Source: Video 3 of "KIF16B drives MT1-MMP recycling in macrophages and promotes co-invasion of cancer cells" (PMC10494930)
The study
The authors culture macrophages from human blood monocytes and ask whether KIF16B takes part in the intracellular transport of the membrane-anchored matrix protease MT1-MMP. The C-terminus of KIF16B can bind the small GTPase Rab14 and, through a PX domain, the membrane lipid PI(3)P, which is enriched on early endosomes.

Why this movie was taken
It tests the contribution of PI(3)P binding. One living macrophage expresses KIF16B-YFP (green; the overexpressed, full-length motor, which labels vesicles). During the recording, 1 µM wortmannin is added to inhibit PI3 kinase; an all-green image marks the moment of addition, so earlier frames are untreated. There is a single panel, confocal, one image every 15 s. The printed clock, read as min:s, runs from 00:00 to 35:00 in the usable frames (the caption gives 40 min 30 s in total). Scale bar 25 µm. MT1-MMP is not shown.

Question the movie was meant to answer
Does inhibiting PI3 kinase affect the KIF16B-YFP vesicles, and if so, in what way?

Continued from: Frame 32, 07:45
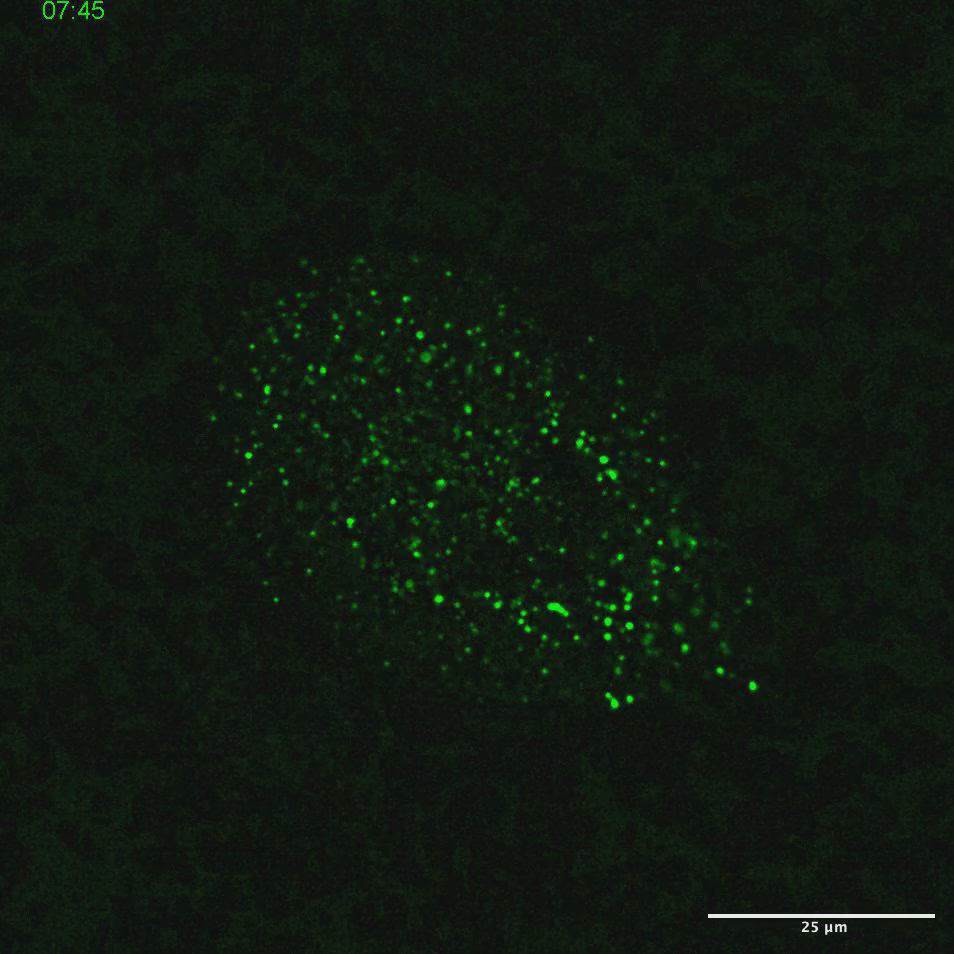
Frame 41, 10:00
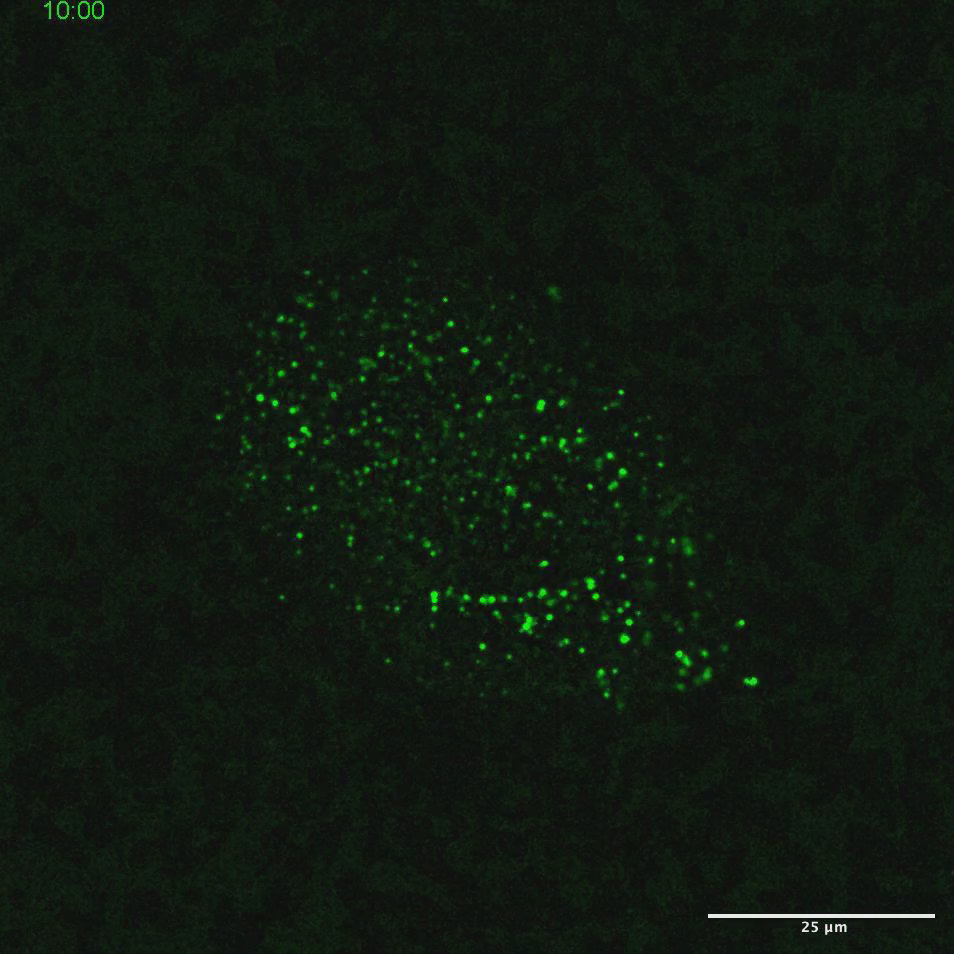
The macrophage reuses its lower route for KIF16B-YFP vesicles, while the motor stays on sharp puncta with little cytosolic haze. I see no drug-addition mark here, so I still treat this as baseline. The lower row loosens by 08:30, bright vesicles crowd back by 09:00 to 09:15, and at 10:00 they form a nearly straight line about 17 µm long, close to the earlier path. Vesicles coming and going along a recurring line suggest a lasting microtubule bundle. The diagonal row in the pointed half, by contrast, scatters from 08:30, so that route is used more briefly.

The bright body in the lower row is replaced by separate puncta at 08:00, favouring touching vesicles over a stable tubule. At the tip, the single punctum of 07:45 already has a second lobe at 08:00; the pair stays together as it drifts about 2.5 µm inward, and is still two-lobed at 10:00. Complete fusion at 07:45 therefore looks less likely. The area occupied by vesicles has also shrunk by nearly a tenth since the start, so slow contraction begins without drug. Behind the tip a cluster builds up from 09:15, while the lower-margin group dims, consistent with shifting peripheral pools.

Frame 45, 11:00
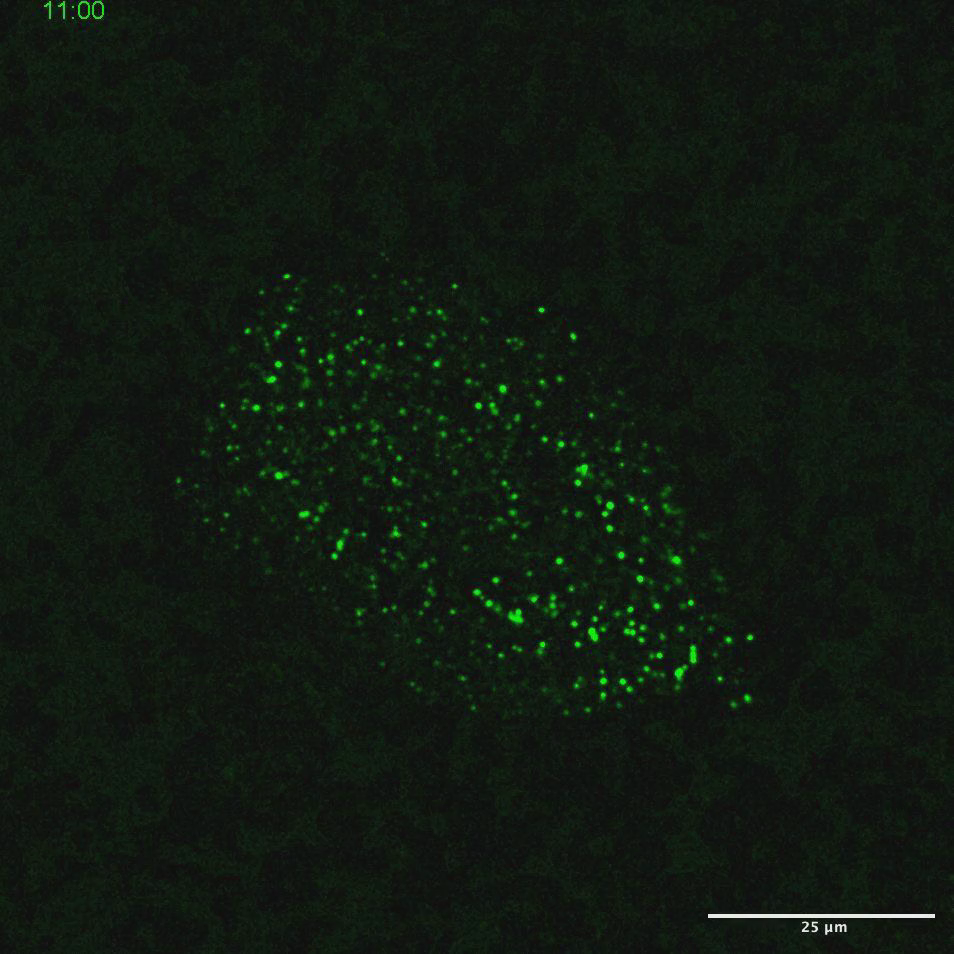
The macrophage meets wortmannin in this interval: the addition mark fills the images at 10:15 to 10:45, so 11:00 is the first treated frame. KIF16B-YFP still sits on sharp puncta with little cytosolic haze, so the motor has not visibly left its carriers. That says little yet, because the drug must first enter the cell and existing PI(3)P must then be consumed; in fibroblasts given a Vps34 inhibitor, PI(3)P-binding probes had dispersed by 10 min (PMC8946653).

The macrophage shows slightly more vesicles, about 460 against 390 at 10:00, including a new band of faint puncta along the lower margin. Vesicles also appear about 4 µm farther out at the broad end, and the outer tip puncta lie roughly 2 µm away from their earlier positions. Cell spreading could contribute, but no single shift realigns the vesicles, so a changed focal plane after addition is the simplest explanation. Counts should therefore be compared with 11:00 as well as with the earlier baseline. The straight lower row has scattered, leaving a short diagonal chain and a clump, as it did repeatedly without drug. The two-lobed tip punctum is replaced by two separate puncta, which favours an unfused pair.

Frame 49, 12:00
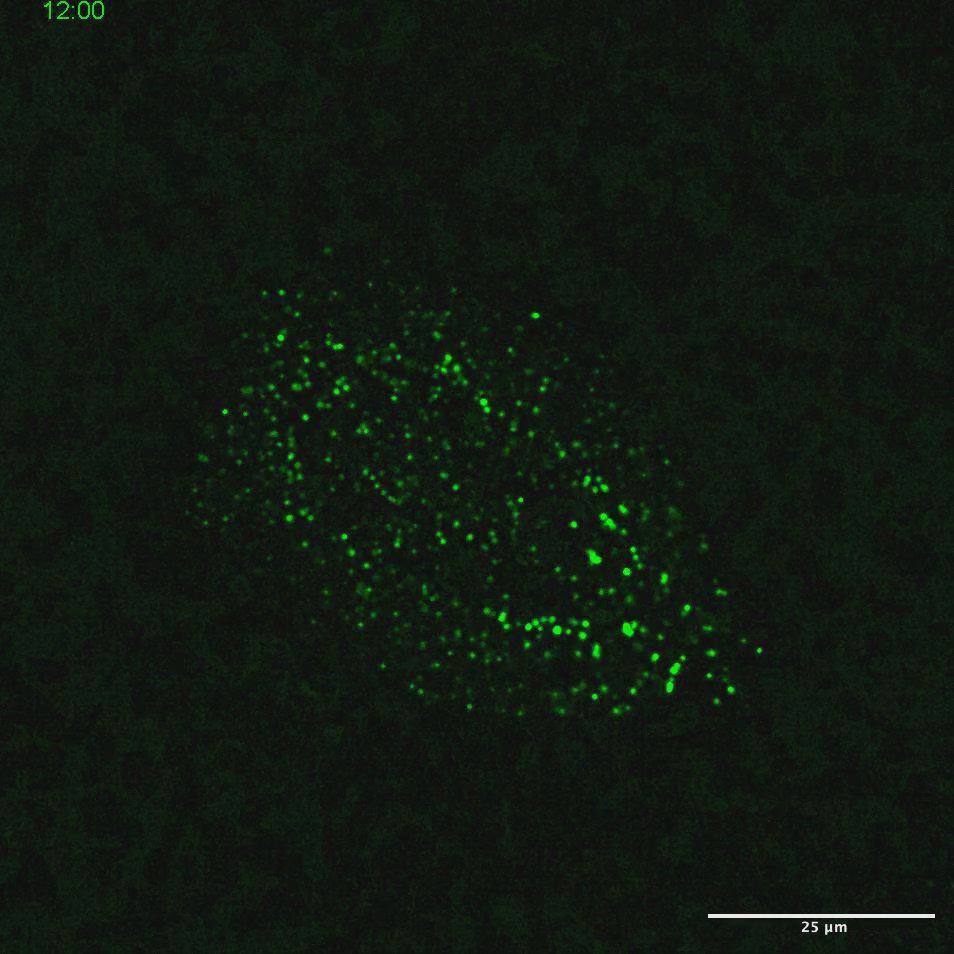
One to two minutes after wortmannin addition, the macrophage still keeps KIF16B-YFP on its vesicles. About 440 puncta stay sharp with no clear rise in cytosolic haze, so there is no visible sign that the motor is detaching. PI(3)P may not yet have fallen far, or Rab14 and other contacts may be holding the motor; this early window cannot separate the two.

Traffic also continues along familiar routes. The lower row reassembles by 11:30 and persists, still exchanging vesicles, to 12:00, while bright carriers gather into a clumpy column in the pointed half from 11:30. Both patterns formed before treatment, so neither counts as a drug effect, and their return suggests that the underlying tracks remain usable.

At the tip, the lower pair creeps about 2 µm inward together between 11:00 and 12:00, while a separate punctum appears about 2 µm beyond the previous outermost one at 11:45. The inward creep could be transport or slight withdrawal of the process; the new punctum shows that vesicles still reach the outer tip.

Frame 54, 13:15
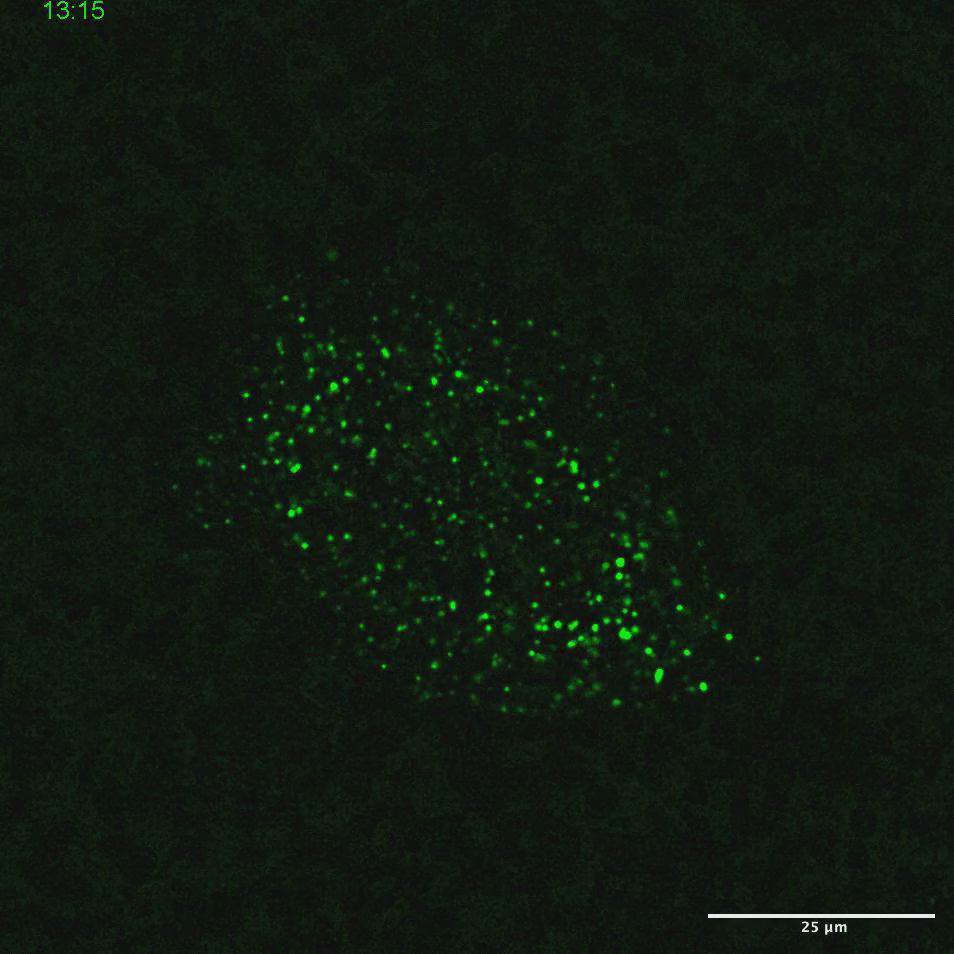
Two to three minutes after wortmannin addition, the macrophage may be starting to lose its faintest KIF16B-YFP carriers, though most motor signal remains on sharp vesicles. Detectable puncta fall from about 440 at 12:00 to 390 at 13:15, as low as the lowest untreated count, and small, dim ones look sparser in the broad half and central region while bright ones persist. Falling PI(3)P could release motor first from lightly loaded vesicles, but fusion into fewer carriers or a small focus change would look similar. Cytosolic haze does not rise, so the thinning must last before it counts as a drug effect.

Bright vesicles still use familiar routes: the lower row persists, loosening by 13:15, and carriers line up along the upper side of the vesicle-poor interior at 12:45 to 13:00. Tracks and transport thus seem intact. Near the pointed end, two adjoining bright bodies give way by 12:45 to one compact body, still single and elongated at 13:15. That is compatible with fusion, though earlier clusters have separated again.

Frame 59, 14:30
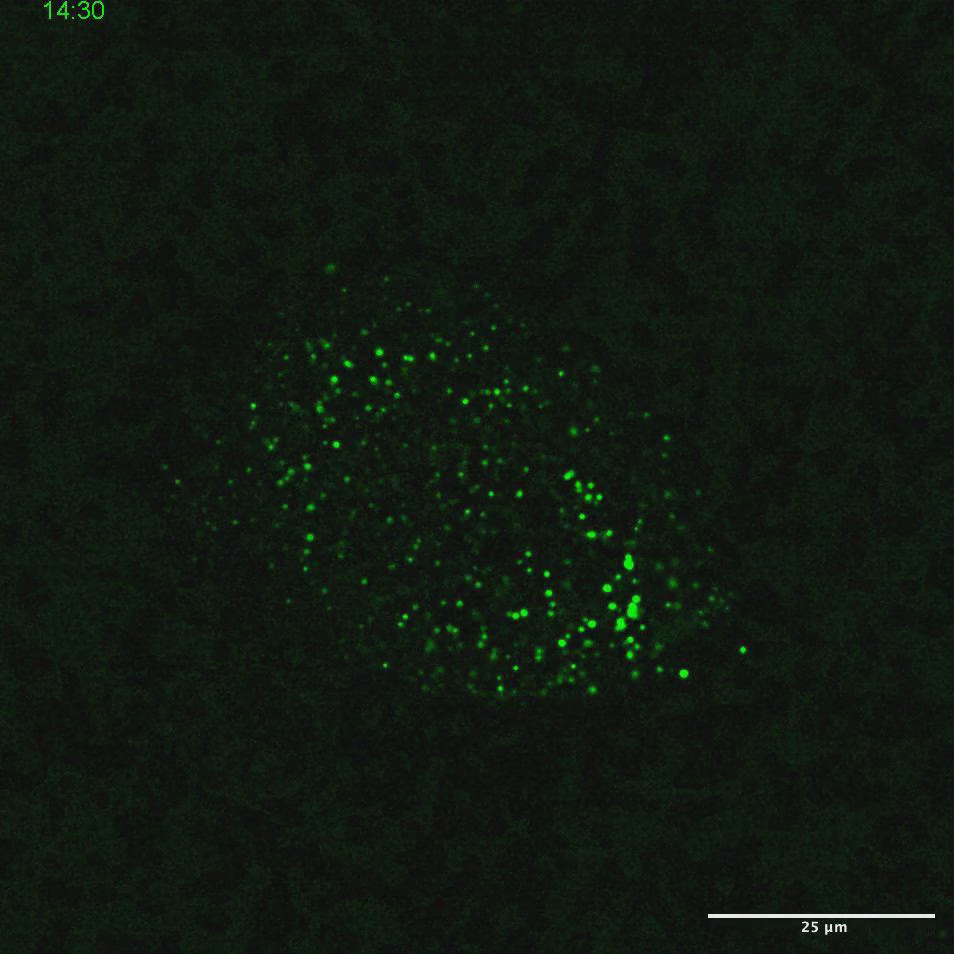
About four minutes after wortmannin addition, the macrophage has not regained its faint KIF16B-YFP carriers: puncta fall from about 390 to 345, for the first time clearly below any untreated frame, with dim and medium-bright ones in the broad half most affected. This strengthens the loss suspected at 13:15 and fits motor leaving membranes as PI(3)P falls. The remaining puncta are no broader, so general defocus is unlikely, but cytosolic haze does not rise either, so the released motor expected from simple detachment is not seen.

The brightest carriers in the pointed half resist this change. They tighten into a chain from 14:00, and by 14:30 it runs about 20 µm past the vesicle-poor interior, including several large bodies that may be fused or just touching. The lower row scatters after 13:45. Carriers still reorganise, so transport continues.

At the tip, a bright punctum appears about 3 µm farther out by 13:45 and then drifts back, while its lower neighbour creeps roughly 2 µm inward, suggesting some peripheral retreat. The elongated body can no longer be identified after 13:15, so its apparent fusion is unconfirmed.

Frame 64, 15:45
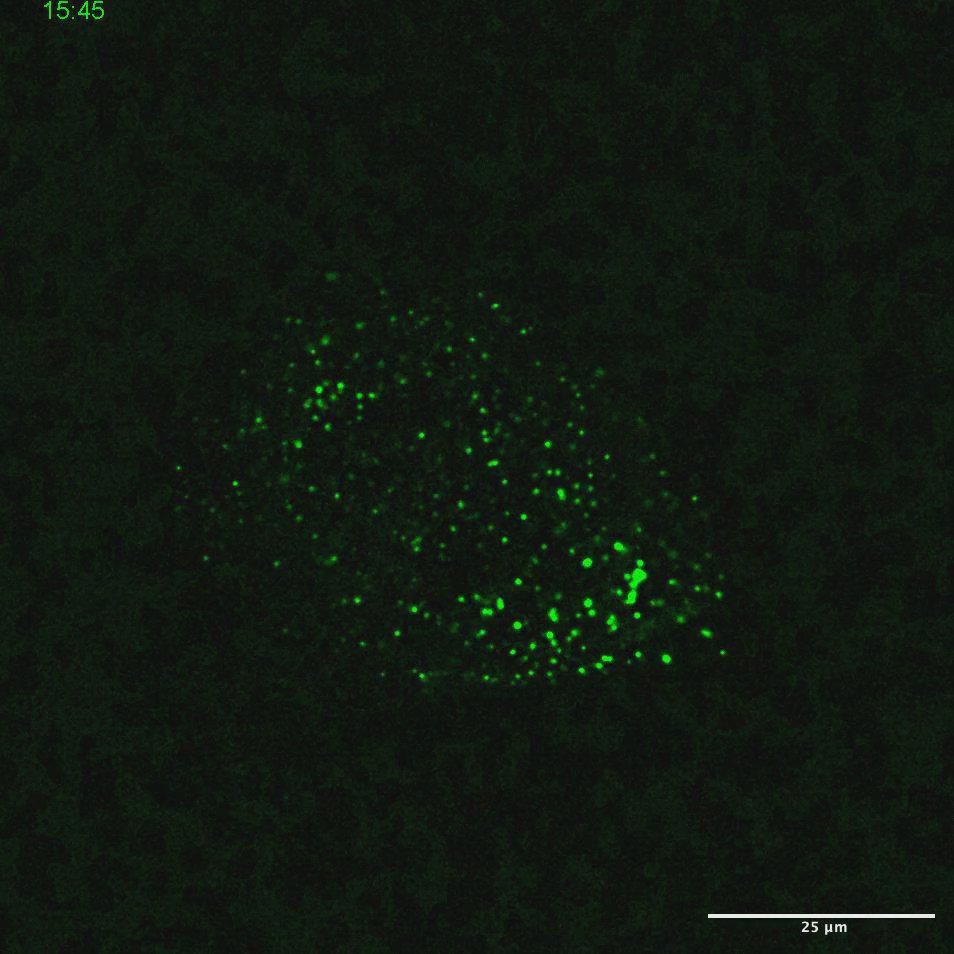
About five minutes after wortmannin addition, the macrophage still keeps bright KIF16B-YFP carriers, but its weaker ones have not recovered. Puncta drop further, from about 345 to 300, and the broad half holds fewer medium-bright ones by 15:45, apart from a small group gathered there from 15:30. The number of bright vesicles stays near 70, and uniform photobleaching should have dimmed those too. Gradual motor loss from lightly loaded membranes remains plausible, yet cytosolic haze does not rise, so the fate of the lost signal is unknown.

In the pointed half, the long chain breaks up as its upper vesicles scatter by 15:15, while several large bodies below close into an irregular clump about 4 µm long that lasts to 15:45. Tethering or early fusion could explain it, but similar untreated groups came apart.

The two tip puncta move inward by roughly 2 µm, the outer one mostly before 15:30. Vesicles at the lower and upper margins also shift inward by about 1 µm. These converging movements suggest slight cell retraction rather than stage drift. Reduced class I PI3 kinase signalling might promote this, but the vesicle area was already shrinking slowly before the drug, so spontaneous retraction is equally possible.

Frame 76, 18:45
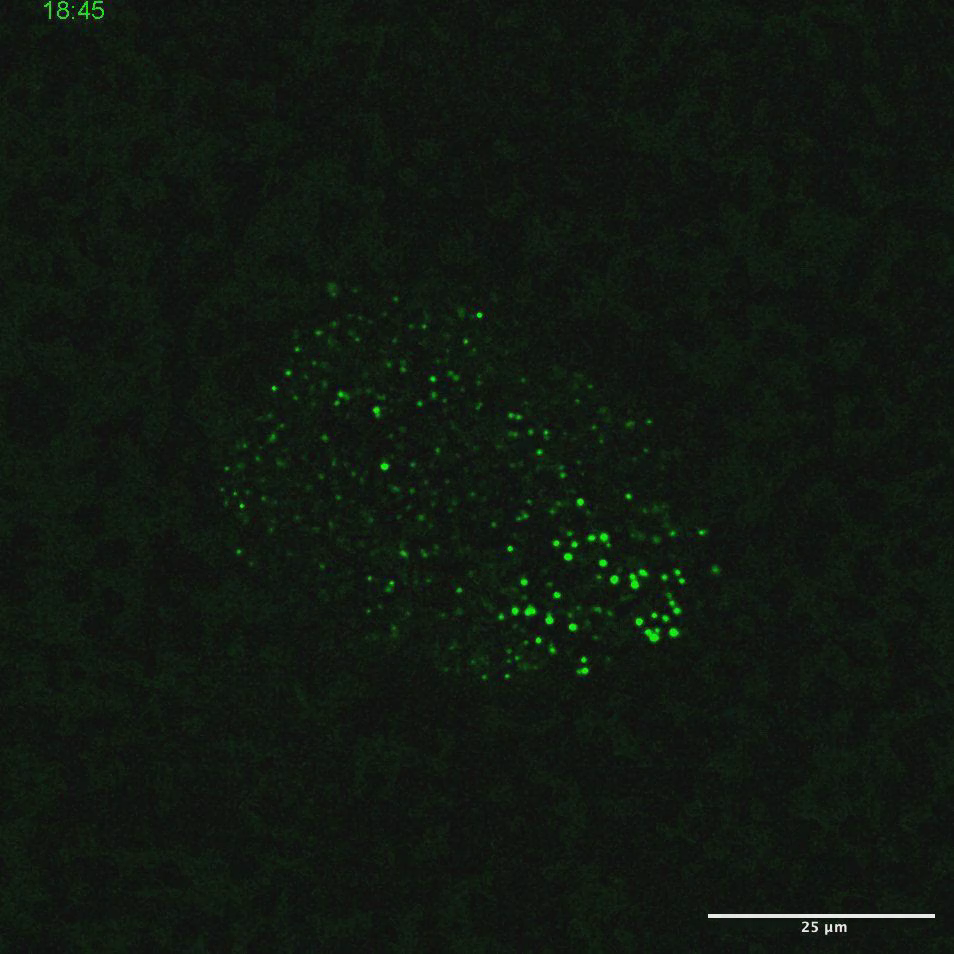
About eight minutes after wortmannin addition, the macrophage splits its KIF16B-YFP carriers into two increasingly distinct populations. By 18:45 the broad half holds mostly faint puncta, with bright ones down from about 20 to 10, and the row along the lower margin has largely faded, while some 40 bright, rounded, well-separated vesicles remain in the pointed half. The sustained loss fits motor leaving lightly loaded membranes as PI(3)P falls, with the strong carriers buffered by more motor, residual lipid or Rab14. Cytosolic haze still does not clearly rise, so detachment is not shown directly.

The large clump opens from 16:45 and its members disperse by 18:45, favouring tethering over fusion. Bright carriers still change places, and a short row forms in the broad half at 16:45 and breaks up, so transport persists.

The whole vesicle-bearing area contracts by about 15%: its boundary recedes 3 to 5 µm at the broad end and at least 2 µm at the pointed end. Vesicle number falls about in step, from 300 to 275, so density hardly changes in this interval. Retraction or rounding of the cell explains a boundary moving inward at both ends better than stage drift, though loss of peripheral signal could mimic it.

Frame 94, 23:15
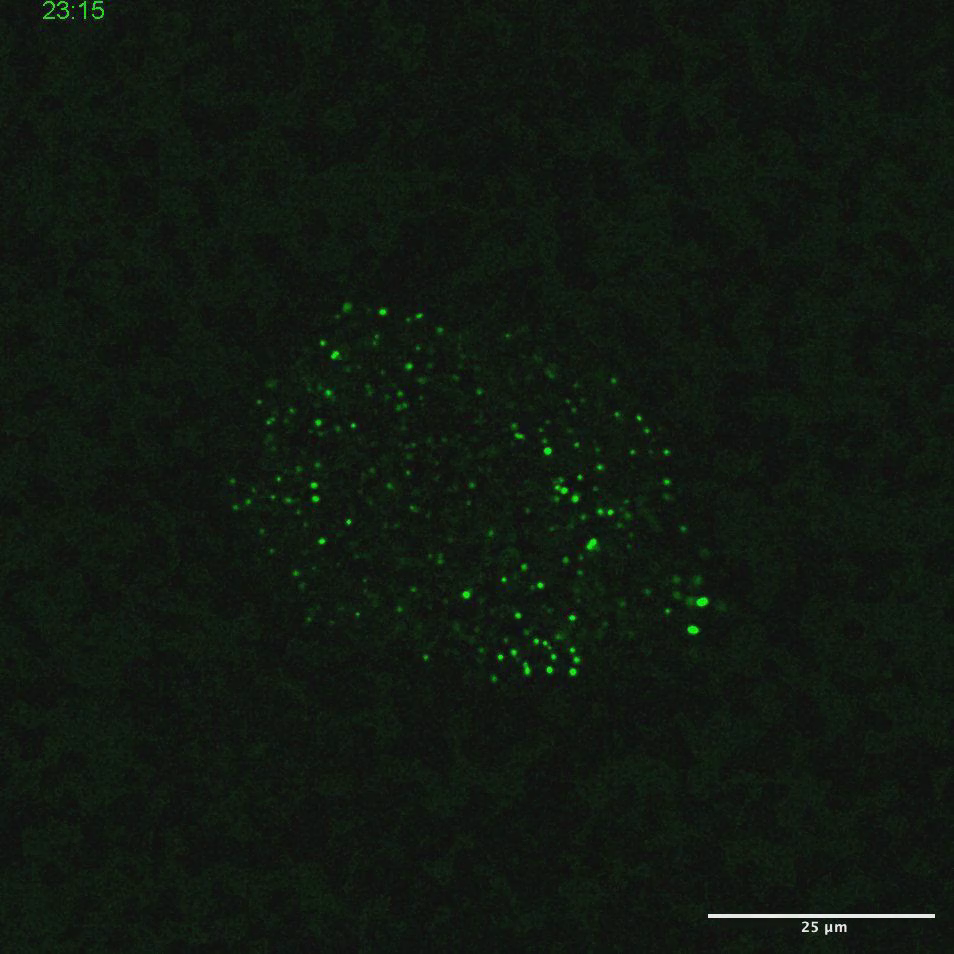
About twelve minutes after wortmannin addition, the macrophage is losing strong KIF16B-YFP carriers too, so the bright population I described as resistant now looks only slower to respond. By 23:15 the pointed half holds about 28 bright vesicles, against some 40 at 18:45. The total drops to about 220 puncta by 20:00 and then levels off, roughly half the number seen just after addition. Continued motor release as PI(3)P falls fits this, but cytosolic haze still does not visibly rise. Fusion alone would not explain it, because the summed vesicle signal has also fallen by nearly half since 11:00.

Redistribution accounts for part of the change in the pointed half. Several bright carriers line up toward the tip by 21:00, the zone behind it then empties, and two bodies just over 1 µm long remain there at 23:15 among soft-edged, probably defocused neighbours. They may be fused or swollen endosomes, or tightly apposed vesicles. Medium-bright puncta also reappear near the broad-end margin, blurring the two-population split and suggesting transport continues. The broad-end boundary recedes only another 1 to 2 µm, so the apparent retraction has slowed.

